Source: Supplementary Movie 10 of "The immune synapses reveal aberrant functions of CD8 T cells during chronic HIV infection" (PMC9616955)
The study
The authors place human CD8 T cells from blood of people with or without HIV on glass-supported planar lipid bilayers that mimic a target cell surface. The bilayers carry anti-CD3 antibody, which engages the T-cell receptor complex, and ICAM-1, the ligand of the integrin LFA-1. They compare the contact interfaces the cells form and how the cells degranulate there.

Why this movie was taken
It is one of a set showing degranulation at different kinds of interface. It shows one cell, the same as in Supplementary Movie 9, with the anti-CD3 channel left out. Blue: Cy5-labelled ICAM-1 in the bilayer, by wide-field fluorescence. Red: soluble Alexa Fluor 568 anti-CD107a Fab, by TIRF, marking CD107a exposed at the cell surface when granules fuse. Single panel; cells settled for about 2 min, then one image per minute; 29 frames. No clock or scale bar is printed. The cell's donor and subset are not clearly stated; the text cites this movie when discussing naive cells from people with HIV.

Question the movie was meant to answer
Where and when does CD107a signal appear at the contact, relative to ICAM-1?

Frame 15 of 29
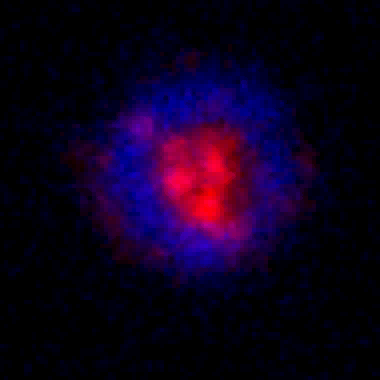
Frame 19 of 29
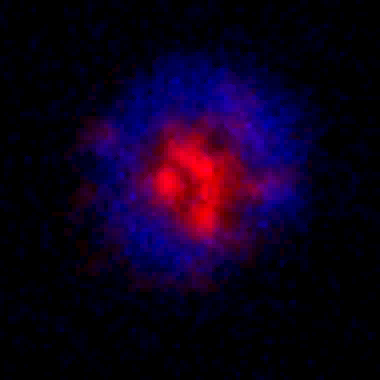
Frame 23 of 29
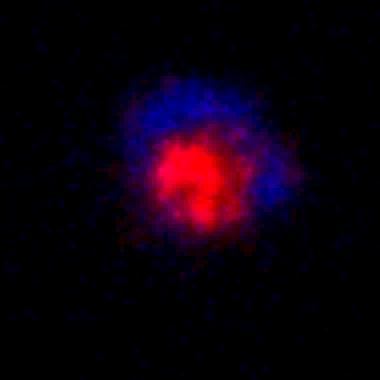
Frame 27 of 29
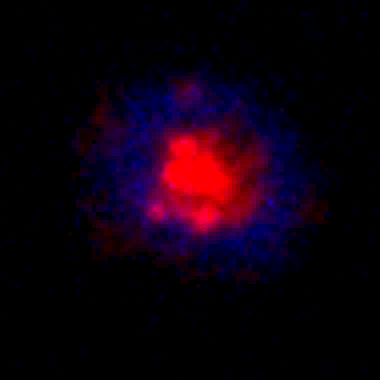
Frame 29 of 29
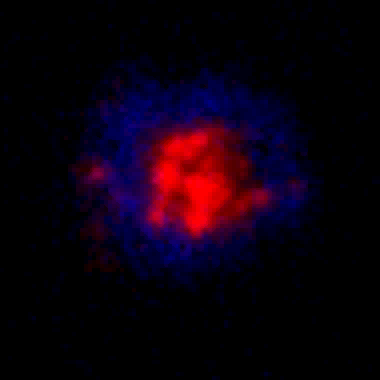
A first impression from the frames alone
Central CD107a stays confined while the surrounding ring collapses on one flank. The contact shrinks strongly and ICAM-1 thins to a weak band on one flank by frame 23, yet the CD107a zone keeps roughly its size and place and does not spread clearly into that flank. The periphery and centre therefore appear decoupled. The integrin ring is commonly described as a seal around secretion; here, keeping exposed CD107a in place does not seem to need a strong ring. Inference: cortical actin, binding to central receptors, or deposition on the bilayer could hold it. CD107a is a membrane protein, so this does not test whether soluble granule contents are sealed in.

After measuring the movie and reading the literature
Granule marker stays central when integrin ring retracts
In one T cell, on one occasion, one side of the adhesion ring briefly shrank while the granule marker stayed over the central T-cell-receptor patch, but the movie cannot show whether the ring normally holds the marker in place.

A T cell meeting a bilayer with anti-CD3 and ICAM-1 forms a bull's-eye: receptors in the centre, an integrin ring around them. CD107a, a granule membrane protein, appears at the surface where granules fuse. The first reader saw the ring collapse on one flank while central CD107a stayed, and inferred that CD107a does not need a strong ring.

That inference needs tests this movie cannot give: membrane contact on the thinned flank, turnover of CD107a, removal of the ring, and a soluble cargo reporter. The evidence is one event in one cell.

The event is partly as described. At frame 23 the lower-left ring loses about half its peak while top, upper-left and right peaks are unchanged, and ICAM-1 outside that flank falls from 76 to 16. It is brief: closure is 75% at frame 23, 96% at frame 25 and full from frame 26, and a weak band remains, drawn in against the centre. Longer dimming is global, with loss of background.

CD107a keeps its place. Its edge and centre barely move, and in the companion Movie 9 it lies over the anti-CD3 patch, which is also stable. Channel bleed-through is excluded. Some measurements cut the other way: flank red rises slightly in frames 22-24, and the flank overtakes the crescent just at frame 23. The rise stays below frame 21, and the same excess occurs earlier with an intact ring. Small spread is therefore not excluded.

My reading is a short edge retraction around a stable centre. The retraction is inferred. TIRF misses membrane away from the glass, so a retracted flank could not report escape. Peripheral red does fall there, but it also falls at the top, where ICAM-1 is kept, so this does not prove local lift-off.

Of three other cells, only the kinapse is usable, and it is mixed. With an open ring in frames 12-18, 69-79% of red stays with CD3; it was 80-100% with the ring closed (frames 4-8) and 35-65% late, as the cell migrates.

The paper reports central release with CD3, and release around CD3 in focal synapses without a ring (Fig 6), but I found no mention of this one-sided loss. The nearest other paper opened places Lamp1 exposure where integrin and receptor coincide and does not test retention.

What remains is one modest timed example that cannot settle whether the ring seals the centre.

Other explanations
Rivals 2 and 3 can both be true alongside the best reading; percentages are not exclusive.
1. The ring never stopped acting as a barrier (about 20%). For: remnant band at r 40-55 px and closure 0.75-1.00; kinapse red loses CD3 association as its ring opens. Against: flank peak is about half its prior value or less; kinapse enrichment is unchanged in f12-18.
2. Something in the cSMAC holds CD107a actively: receptor-rich membrane, actin or bilayer-bound deposits (about 25%). For: overlap with CD3, red spots behind the moving kinapse (some red spots on that bilayer are already off-cell earlier, so origin is uncertain). Against: never separated from delivery; no actin data.
3. Continued exocytosis balances spread or uptake (about 35%). For: total red rises over the movie and the paper reports steady increase in the cSMAC. Against: total red is 2.47M at f20 and falls to 1.38M at f25, so net gain is not seen then.
4. Display or bleaching artefact: about 5% for the f23 asymmetry, likely for much of the global dimming. For: background and hole fall with the ring. Against: N, NW and E peaks unchanged at f23.
5. CD3 bleed-through making a fixed red disc (below 3%). Against: in f1-6 green is 109-174 with red 32-61; M11 has strong green and almost no red.

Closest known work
Nearest opened: PMC9616955 (source). Same: central CD107a with CD3, and release around CD3 in focal synapses lacking a pSMAC. Left as new: only one timed example of CD107a staying central through a one-to-two-minute, one-flank ring retraction.
PMC9184626 (opened, passages): pHluorin-Lamp1 in mouse CTLs shows degranulation sites placed where ligand-bound LFA-1 and TCR coincide; LFA-1 blockade suppresses Lamp1 exposure. Differs: concerns where fusion occurs, not retention; it speaks for integrin mattering to secretion.
PMC7177831 (opened, passages): TIRF of mouse CTLs on anti-CD3/ICAM bilayers; exocytosis placed in the cSMAC secretory domain, pSMAC described as stabilising the synapse; cites fusion modes differing in diffusion of membrane LAMP1. Differs: no ring-loss test.
PMC8873490 (abstract only): attack particles; relevant to the deposit rival.
PMC10776856 (abstract only): LFA-1 nanoclusters tune cytotoxicity.
Searches 22-24, 31-33 and 35-37 found no CD107a-retention test during ring loss; they cover open titles and abstracts only, so absence is weak evidence.

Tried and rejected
Display or bleaching as cause of the f23 asymmetry: rejected, N/NW/E peaks unchanged while SE-W fall by 44-58%. Drift: CD3 patch and red centre stay. Bleed-through: rejected. Clear outward leak through the flank: no rise above f21 until f27, but small rises f22-24 and the flank-crescent flip are reported above. Flank-specific loss of peripheral red as proof of lift-off: rejected, N falls too. The CD3-zone metric can detect CD107a away from CD3 (M13, 0.90 at f11 to 0.35 at f25). Closure is relative to the brightest sector and is meaningless where ICAM-1 is nearly absent (M11) or fills the contact (M15), where it still scores near 1 in most frames.

